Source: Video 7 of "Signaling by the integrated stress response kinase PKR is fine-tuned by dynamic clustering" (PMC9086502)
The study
The authors use live microscopy of human H4 neuroglioma cells to examine how PKR, a kinase that senses double-stranded RNA, behaves in living cells when activated. PKR phosphorylates eIF2α, a subunit of the translation initiation factor eIF2, which shuts down protein synthesis temporarily.

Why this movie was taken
To follow the kinase and its substrate together in the same cells. The cells stably express PKR tagged with mRuby (red, left panel) and eIF2α tagged with mNeon (green, right panel); both panels show the same field. Cells were transfected with 2 µg/ml poly I:C, a synthetic double-stranded RNA mimic that activates PKR. Time-lapse confocal fluorescence microscopy. The caption says one image every 5 min for 90 min, but the clock printed in the frames runs from 0 to 115 min, so the exact interval is unsure. Scale bar 10 µm.

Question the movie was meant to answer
How are PKR and eIF2α each distributed in the cell over time after poly I:C, and how do the two distributions compare?

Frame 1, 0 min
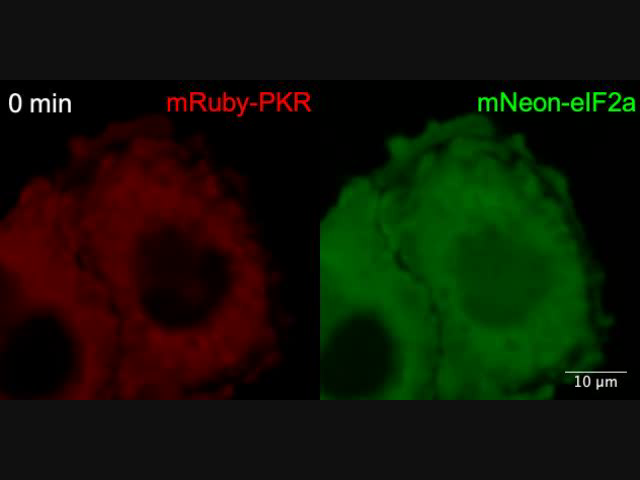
These H4 cells carry both halves of an antiviral switch: PKR, which senses double-stranded RNA, and its substrate eIF2α, part of the factor that brings initiator tRNA to the ribosome. From other work, idle PKR is largely monomeric. Long double-stranded RNA binds its two RNA-binding domains and brings kinases together, so they dimerize and autophosphorylate. Active PKR then phosphorylates eIF2α, which traps the exchange factor eIF2B and stalls most initiation. Poly I:C supplies the RNA here, and the experiment asks where kinase and substrate meet: throughout the cytosol, or at sites where PKR concentrates, with or without eIF2α.

At clock zero neither protein shows any local assembly. mRuby-PKR fills the cytoplasm of the neighbouring cells almost evenly and is largely kept out of the central cell's nucleus, as expected if the kinase is soluble and little poly I:C has yet engaged it. mNeon-eIF2α is also diffuse through the same cytoplasm, so the two already share a compartment and could meet by diffusion. It enters the central nucleus far more than PKR does: that nucleus holds about three quarters of the cytoplasmic eIF2α signal but only about a sixth of the PKR signal. The neighbour's large round dark body holds little of either protein, so it may be a nucleus or a big vacuole. The tags report location, not phosphorylation, so an even distribution suggests resting PKR but cannot prove it inactive.

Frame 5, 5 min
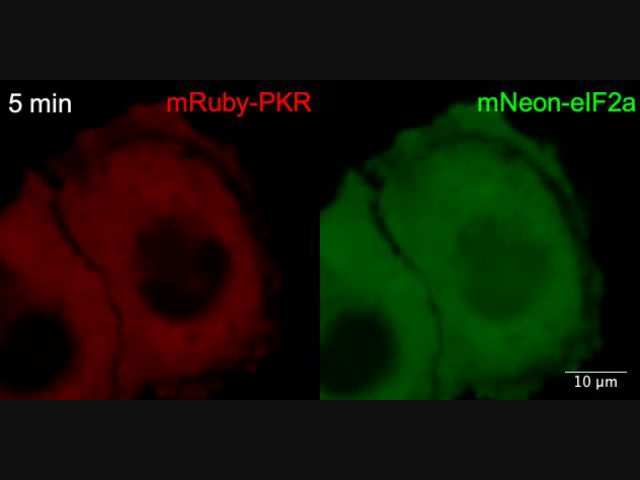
PKR has not yet gathered anywhere: mRuby-PKR still fills the cytoplasm and stays mostly out of the central nucleus, and mNeon-eIF2α remains diffuse in the same cytoplasm, again with much weaker exclusion from that nucleus. This probably reflects delivery. Transfected poly I:C must be taken up and escape endosomes before cytosolic PKR can bind it, although kinase activation without visible clustering would look the same.

What did change is the cells' outline. The knobbly margin of the central cell is smoother, its border with the neighbour is a cleaner gap, and a dark arc now sets a thin outer rim apart from the cell body. Both proteins show the same pattern, so it reflects cell shape rather than a PKR response. The cell is probably remodelling its ruffled, actin-rich edge, though a small focus shift could expose a different slice of it.

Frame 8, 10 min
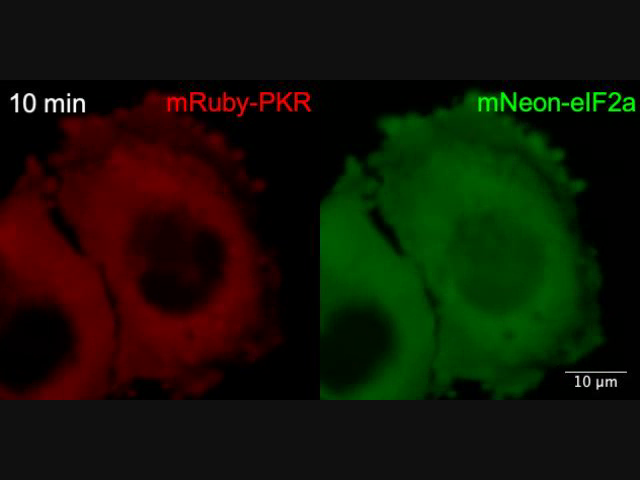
PKR is still soluble 10 minutes in. mRuby-PKR and mNeon-eIF2α both fill the cytoplasm without local enrichment, so neither protein reports a visible assembly on double-stranded RNA. The faint PKR signal within part of the central nucleus was already there at 5 minutes, so it is not a new response. It could be nucleolar PKR, known from other work, or cytoplasm above or below the nucleus.

The central cell's edge is again studded with small rounded protrusions, and the dark arc behind its rim has largely filled in. The smoothing noted earlier was therefore transient, fitting continual ruffling or small blebs driven by cortical actin, though focus may contribute. The cells have also separated further along the upper part of their border while staying close below. Small dark spots beneath the nucleus exclude both proteins, so they are probably vesicles or vacuoles; whether they carry poly I:C cannot be told.

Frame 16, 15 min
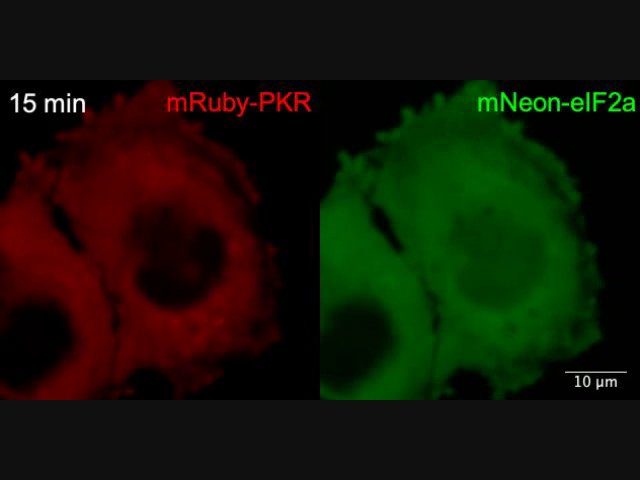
PKR may be starting to gather on double-stranded RNA: one or two faint specks of mRuby-PKR now stand out from the even cytoplasm just below the central cell's nucleus, the first local enrichment so far. If they are real, a likely explanation is that poly I:C has reached the cytosol there and is bound by several kinases at once, since one long RNA can hold many PKR molecules. The specks are barely brighter than their surroundings, so they could also be PKR around a vesicle or noise, and only persistence or growth would settle it. mNeon-eIF2α shows no matching enrichment, so the substrate remains soluble, and nearly all the PKR does too.

The dark arc behind the central cell's upper outer rim has reopened, which supports continual ruffling or folding of the edge. The gap at its lower margin has become a larger, rounder space lacking both proteins, probably through local edge retraction.

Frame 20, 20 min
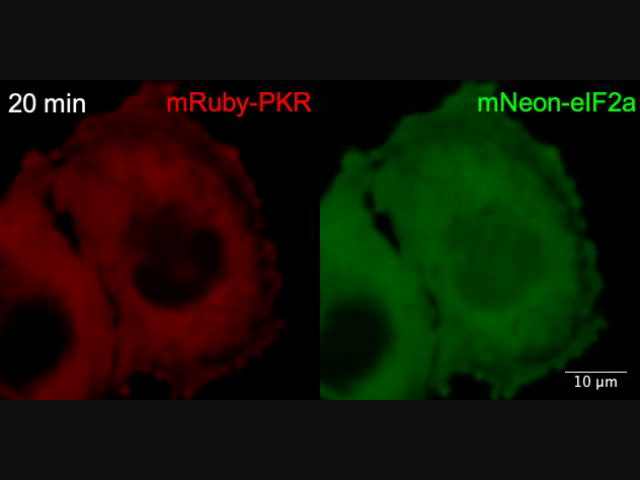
PKR is back to an even cytoplasmic distribution: the faint mRuby-PKR specks below the central nucleus at 15 minutes have not persisted or grown, so they are not evidence that clustering had begun. They were probably noise or PKR around a vesicle, though a small assembly could have drifted out of the optical section, as the dark vesicle-like spots there have also faded. mNeon-eIF2α remains diffuse too. Any kinase already active must therefore be working in dispersed form, or poly I:C has not yet reached enough cytosolic PKR.

A small rounded patch of PKR inside the central nucleus has kept its place, which favours a nucleolus over overlying cytoplasm, without proving it.

The central cell's upper margin has smoothed again while its outer side stays knobbly, with dark pockets behind the rim. Both proteins show this, so different stretches of the edge are probably ruffling independently of any visible PKR redistribution.

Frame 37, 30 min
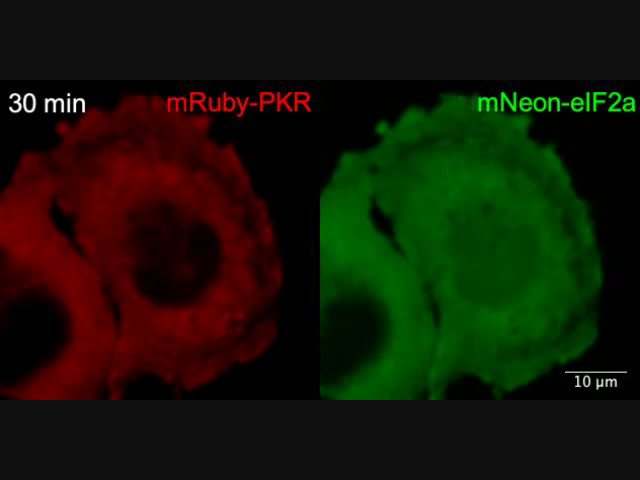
PKR is still overwhelmingly soluble at 30 minutes, but its cytoplasmic distribution has become less even. At 25 minutes it was still smooth; now the mRuby-PKR around the central nucleus is mottled, with a few tiny specks beside a dark, vesicle-like spot between the nucleus and the outer edge. These could be the first small PKR assemblies on poly I:C reaching the cytosol, perhaps near an endosome. However, mNeon-eIF2α has also become slightly grainier, and both proteins look somewhat brighter and sharper, so a small focus change or crowding around vesicles explains much of this equally well. The 15-minute specks did not last, so persistence is again the test. eIF2α shows no distinct focus of its own.

The central cell has pulled back its upper tip and replaced that smooth margin with rounded protrusions and a notch, while its outer side has smoothed. Ruffling or blebbing thus keeps shifting around the edge, with no visible link to PKR.

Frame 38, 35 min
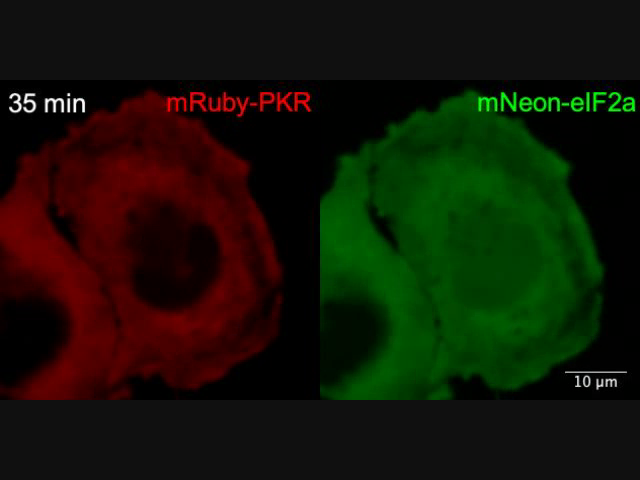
PKR has again failed to hold any assembly. The tiny mRuby-PKR specks beside the vesicle-like spot at 30 minutes are gone, and the mottling around the nucleus has smoothed out. mNeon-eIF2α lost its graininess over the same interval, so the 30-minute texture was probably a focus change or passing vesicle crowding rather than the start of PKR clustering on poly I:C. Kinase and substrate still share the cytoplasm as soluble proteins. If any PKR is already active, it is either dispersed or in complexes too small to resolve here. The small intranuclear PKR patch persists in place, still consistent with a nucleolus.

The central cell has pushed its upper margin back out, replacing the notch and rounded protrusions with a pointed tip and an angular shoulder. Its lower border with the neighbour has closed to a thin, beaded line, suggesting renewed close apposition. Both proteins outline these changes, so they probably reflect continued actin-driven edge remodelling.

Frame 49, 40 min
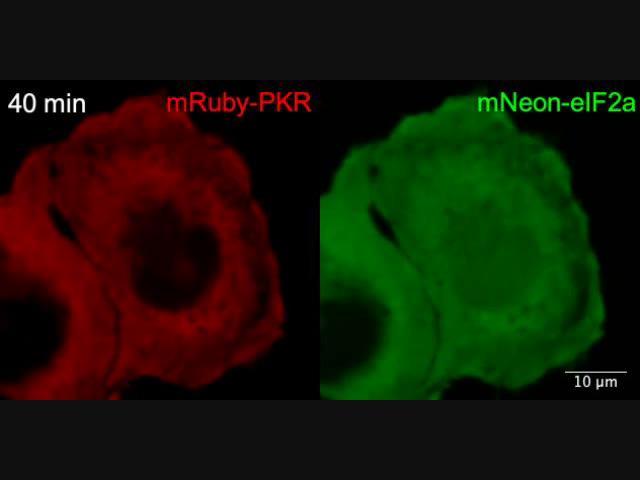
PKR still has no assembly that can be told apart from its surroundings, but the cytoplasm around the central nucleus is mottled again, as at 30 minutes. The texture now comes mainly from small dark spots below and to the upper outer side of the nucleus that exclude mRuby-PKR. mNeon-eIF2α shows several of the same spots below the nucleus, so they are probably vesicles displacing both soluble proteins. The slightly brighter PKR between them could be cytosol squeezed between vesicles or very small clusters on poly I:C. Both proteins also look brighter and sharper, so a focus shift probably contributes. eIF2α forms no foci, and the intranuclear PKR patch keeps its place.

The central cell has replaced its angular upper shoulder with broad, rounded lobes and pushed out a small point at its lower outer corner. Its upper border with the neighbour has partly closed, leaving a small round gap above a slit, which suggests the edges are re-apposing as ruffling continues.

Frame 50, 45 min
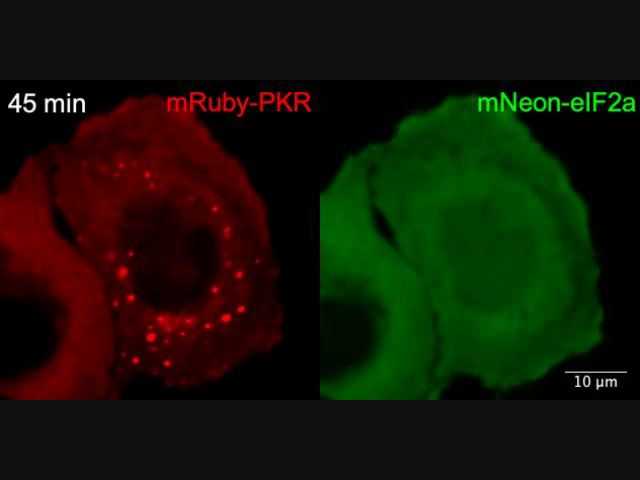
PKR in the central cell has abruptly assembled. Within one interval, after 40 minutes without a lasting focus, mRuby-PKR has condensed into some two dozen bright puncta, up to about 1.5 µm across, around the nucleus, with an irregular patch just beneath it. The PKR between them has dimmed while the neighbour's has not, so the clusters probably draw on the soluble pool; eIF2α dims much less, so thinning or focus cannot explain most of it.

The likely trigger is poly I:C reaching the cytosol, where long RNAs hold many kinases and PKR dimerization could link these complexes cooperatively, giving a long lag and then a sudden onset. The neighbour's PKR stays diffuse, suggesting each cell crosses this threshold separately, perhaps according to RNA delivery.

mNeon-eIF2α forms no matching foci. Substrate is therefore not visibly concentrated with the kinase, though brief contacts at cluster surfaces, or with the remaining dispersed PKR, would not show.

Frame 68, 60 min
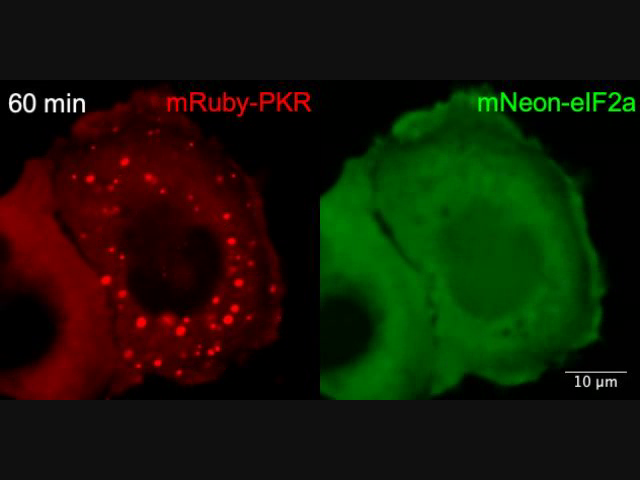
PKR assembly in the central cell is now lasting: unlike the earlier specks, the puncta of 45 minutes have persisted, and more have joined them, from about 30 bright bodies to about 45. By 50 minutes the irregular patch beneath the nucleus had resolved into rounded bodies. Since then small foci have appeared farther out, toward the upper margin and outer edge, as several upper ones brightened. The largest stay near 1.6 µm, so the later gain is mostly in number. Rounding hints at mobile, rearranging complexes, but does not prove liquid behaviour.

Dispersed PKR has not gone on dimming everywhere. Below the nucleus, where clusters formed first, it is no lower than at 45 minutes, whereas above the nucleus, where foci appeared later, it has fallen by about a quarter relative to mNeon-eIF2α. That pattern fits each region's clusters drawing on nearby soluble kinase, probably as poly I:C spreads through the cytosol. The neighbour's PKR remains diffuse.

eIF2α still joins no cluster. The few dark spots in its cytoplasm do not consistently match PKR puncta, so they are probably vesicles rather than proof of exclusion. If clustered PKR phosphorylates eIF2α, exchange must be transient; otherwise dispersed PKR may do most of it.

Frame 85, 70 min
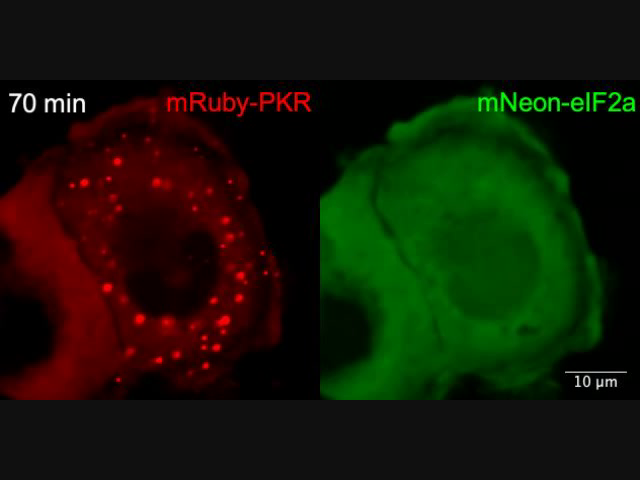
PKR in the central cell has moved from assembling to maintaining its clusters: puncta number and size change little over these 10 minutes, and the dispersed mRuby-PKR shows no further clear fall. Recruitment may be nearing balance, limited by available PKR or accessible poly I:C, though one optical section cannot give a total count.

The clusters remain mobile. Two beside the nucleus, on the neighbour's side, came into contact by 65 minutes, yet by 70 a bright one and a fainter one lie apart. That looks like contact without lasting fusion, although one may have left focus and another taken its place. The foci near the lower margin also rearranged as that edge pulled back, so cytoplasmic flow probably carries them.

mNeon-eIF2α still joins no cluster. Its dark spot beneath the nucleus is now elongated and lies between PKR puncta, supporting a vesicle rather than exclusion by a cluster. The neighbour's PKR remains diffuse, so the response is still not synchronized between cells. As that cell shifts, a second dark body has come into view at its far side. It excludes most PKR but keeps about three quarters of the cytoplasmic eIF2α, as the central nucleus does, so it is probably the neighbour's nucleus. The larger round body below it is almost empty of both proteins, which suggests a vacuole.

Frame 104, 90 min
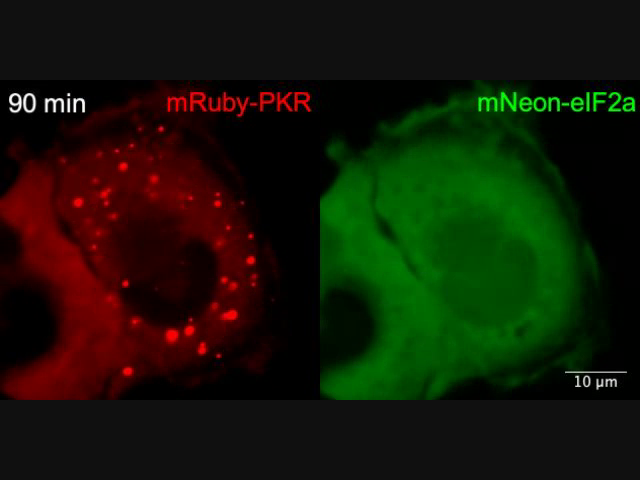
PKR in the central cell is now held in somewhat fewer visible bodies, about 30 bright ones against about 40 at 70 minutes, but whether its clusters are coarsening is unclear. Many small mRuby-PKR foci below the nucleus have left the section as the lower cytoplasm rearranged, and some of the remaining bodies touch or form elongated pairs. The largest body beneath the nucleus now measures about 2 µm, but it was already there at 70 minutes as a dimmer, blurred body and became sharp and bright only between 85 and 90. Its apparent growth may therefore be mostly movement into focus. Sticky complexes bridged by poly I:C and PKR dimers could merge, but no fusion is resolved at this interval, and foci moving out of the optical section could also lower the count.

Dispersed PKR has not fallen further. It is somewhat brighter, also relative to mNeon-eIF2α, so a focus or thickness change shared by both proteins does not explain all of it; light from clusters just outside the section or some return of kinase to the soluble pool could add to it. eIF2α still joins no cluster, even the largest.

The neighbour's PKR remains mostly diffuse. A punctum near the poorly resolved lower border probably belongs to the central cell, where similar foci lay earlier.

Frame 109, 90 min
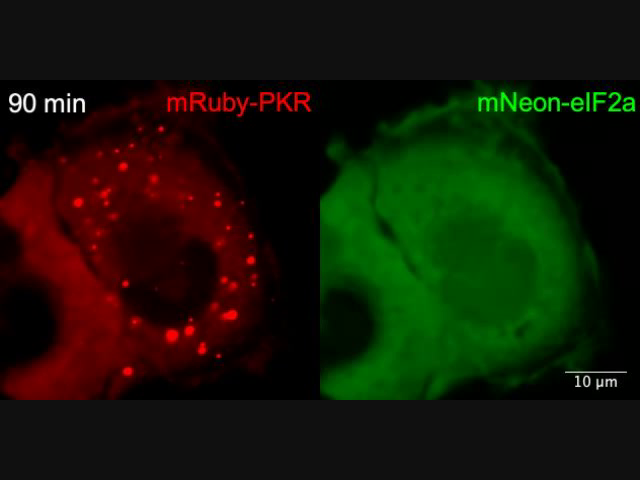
The system has not moved on: the clock still reads 90 min, and every PKR cluster in the central cell keeps its place, size and brightness, including the largest body beneath the nucleus and the touching pairs beside it. This is the same time point shown again, so the unchanged pairs cannot tell us whether touching clusters resist fusion or are slowly merging, and the suggested coarsening is neither supported nor weakened.

mNeon-eIF2α likewise remains diffuse, with no focus at even the brightest PKR bodies, and the neighbour's PKR is still mostly dispersed. Slight softening of the fine texture in eIF2α is a compression effect, not a redistribution of substrate.

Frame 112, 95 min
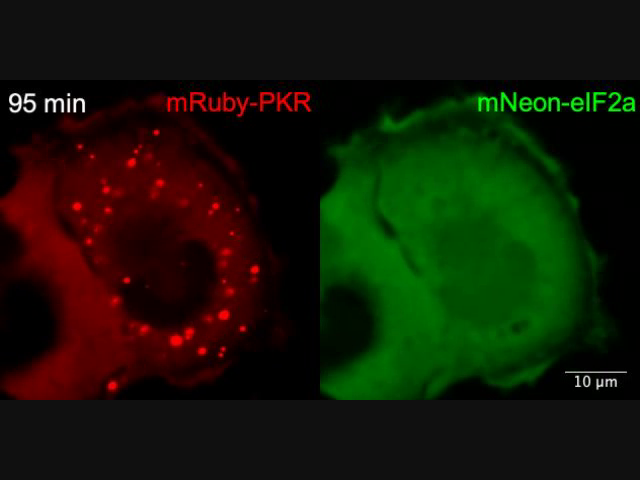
The central cell is maintaining its PKR clusters while they keep rearranging, and coarsening gains modest support. The elongated body on the lower outer side of the nucleus is now rounder, and a touching pair below it has become one round focus. Both fit fusion and relaxation of deformable PKR-poly I:C complexes, but a partner could also have drifted away or out of focus: two small foci now sit beside the second body. A fresh contact has appeared next to the largest body, which has not grown, so any coarsening is slow, and dispersed PKR shows no clear fall.

mNeon-eIF2α still joins no cluster. Its dark spot lies between PKR bodies, again favouring a vesicle. The rim has re-formed thin ruffles, and the lower-border punctum has shifted about 3.5 µm to beside the intercellular cleft, probably carried with the moving edge. This makes its assignment to the central cell less certain; the neighbour's PKR is otherwise diffuse.

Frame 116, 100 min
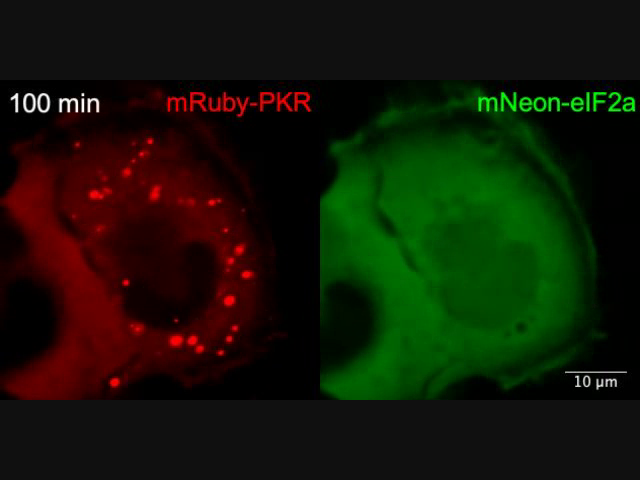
PKR clusters in the central cell are being redistributed rather than newly assembled. Several mRuby-PKR foci that lay apart beside the upper part of the nucleus are gone from those places, and a tight group with one elongated bright body now sits among them. Nearby, a bright focus and its faint partner have become a touching, elongated pair. Below the nucleus, the small contact next to the largest body has given way to one rounder focus. This fits sticky PKR-poly I:C complexes meeting and sometimes merging, though foci crossing the optical section could look similar. The largest body has not grown, so coarsening remains slow and local.

Small foci near the upper margin form a short row, probably reflecting flow or crowding between organelles, possibly a cytoskeletal track.

mNeon-eIF2α still joins no cluster, even where PKR bodies crowd together. Its dark spot, now round, still lies beside PKR foci rather than on one, which again favours a vesicle. The neighbour's PKR remains diffuse apart from the persistent punctum by the cleft.

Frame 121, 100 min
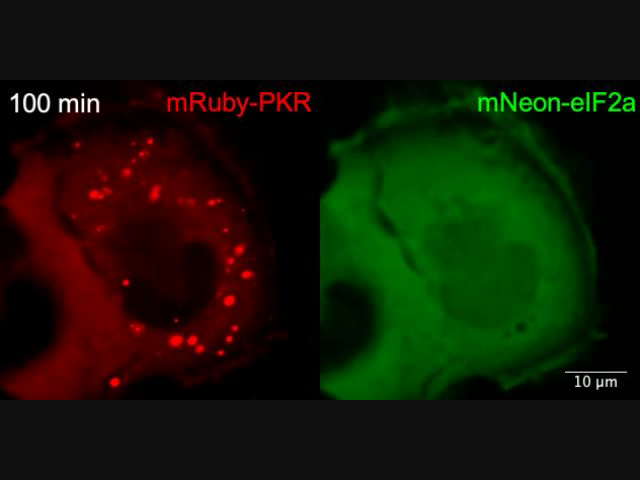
The PKR assemblies and their substrate have not advanced: the clock still reads 100 min, and every mRuby-PKR cluster in the central cell keeps its place, shape and brightness, from the tight group above the nucleus to the largest body beneath it. This is the same time point shown again, so the elongated pairs that still touch say nothing about whether the PKR-poly I:C complexes resist fusion or are slowly merging. The case for slow, local coarsening is neither strengthened nor weakened.

mNeon-eIF2α likewise stays diffuse, with no focus at even the brightest PKR bodies, and the neighbour's PKR remains dispersed apart from the punctum by the cleft. The slight loss of fine texture in both proteins comes from compression and does not report exchange between clustered and soluble PKR.

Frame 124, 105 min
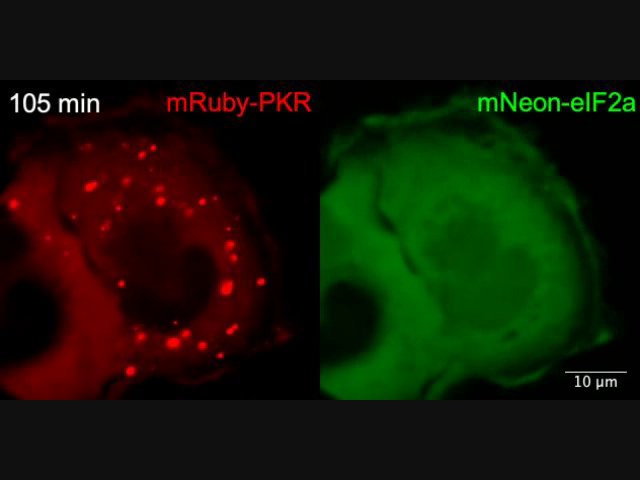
The neighbour now appears to be starting its own PKR response, about an hour after the central cell: one bright mRuby-PKR focus has appeared near its upper outer edge, with two faint specks between its nucleus and the shared border. Its dispersed PKR remains bright, as expected if only a small fraction has been recruited. Later arrival of poly I:C in the cytosol would explain the delay, as would a higher threshold for assembly. Earlier faint specks vanished, so these need to persist, and the bright focus could have moved in with the shifting edge.

In the central cell, the touching pair above the nucleus has separated, so contact there was not fusion. A body on its outer side is larger and elongated, perhaps a merger in progress, while two small foci below it now touch.

mNeon-eIF2α gathers at no PKR focus in either cell. Its flattened dark spot now lies very close to one, but larger clusters leave no such gap, so it is still probably a vesicle.

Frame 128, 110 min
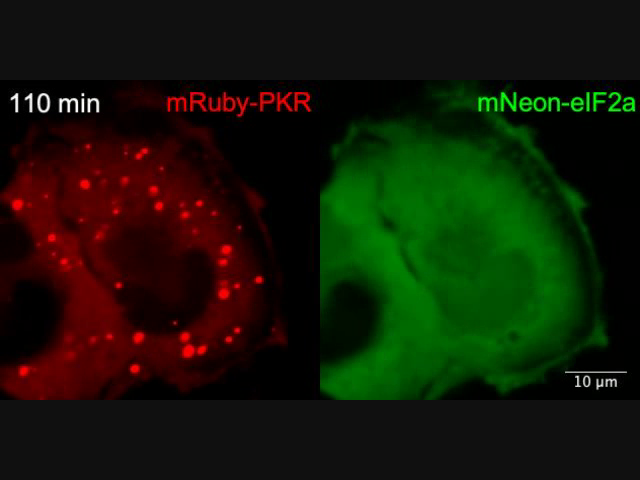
The neighbour has now clearly switched on its own PKR assembly, about an hour after the central cell. Its bright focus and the two faint specks from 105 minutes have passed the persistence test. The specks have become distinct puncta, and roughly ten more foci have appeared between its nucleus and the shared border and across its lower cytoplasm. Its dispersed mRuby-PKR has fallen by about 14% relative to mNeon-eIF2α, which points to recruitment from the soluble pool. The same abrupt onset at a different time suggests a threshold crossed separately in each cell, probably when enough poly I:C reaches its cytosol.

In the central cell, the elongated body above the nucleus has become round, as a deformable cluster would after fusion. The small touching pair at the lower outer side has separated, so contacts still have mixed outcomes.

eIF2α joins no cluster in either cell: at the bright PKR puncta its level matches the surrounding cytoplasm to within about 1%. The lack of substrate enrichment is therefore not peculiar to one cell or to older assemblies.

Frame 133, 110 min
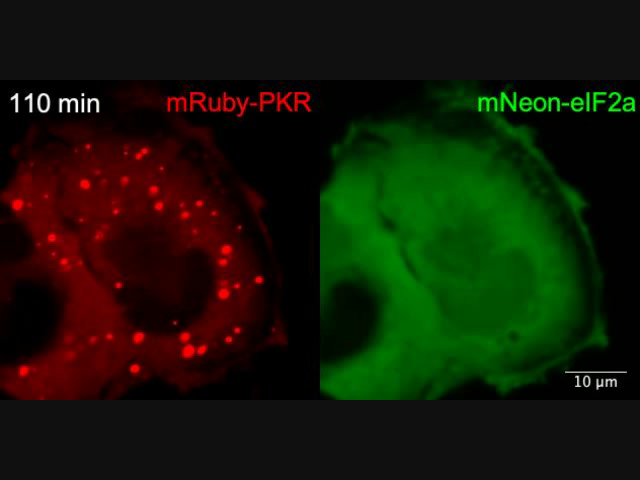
The PKR assemblies and their substrate have not advanced: the clock still reads 110 min, and every mRuby-PKR focus in both cells keeps its place, shape and brightness. This is the same time point shown again, so it cannot tell us whether the neighbour's young response is still recruiting soluble kinase, or whether the closely packed bodies beneath the central nucleus will merge.

mNeon-eIF2α likewise stays diffuse in both cells. The largest PKR bodies neither gather it nor leave consistent matching gaps in it, so substrate may enter them at roughly its cytosolic level, although out-of-focus signal could fill in small gaps. In fixed A549 cells, too, no exclusion of eIF2α from PKR foci was seen (PMC9388085). If it does enter, eIF2α could meet clustered kinase without accumulating there, but location alone cannot show where it is phosphorylated.

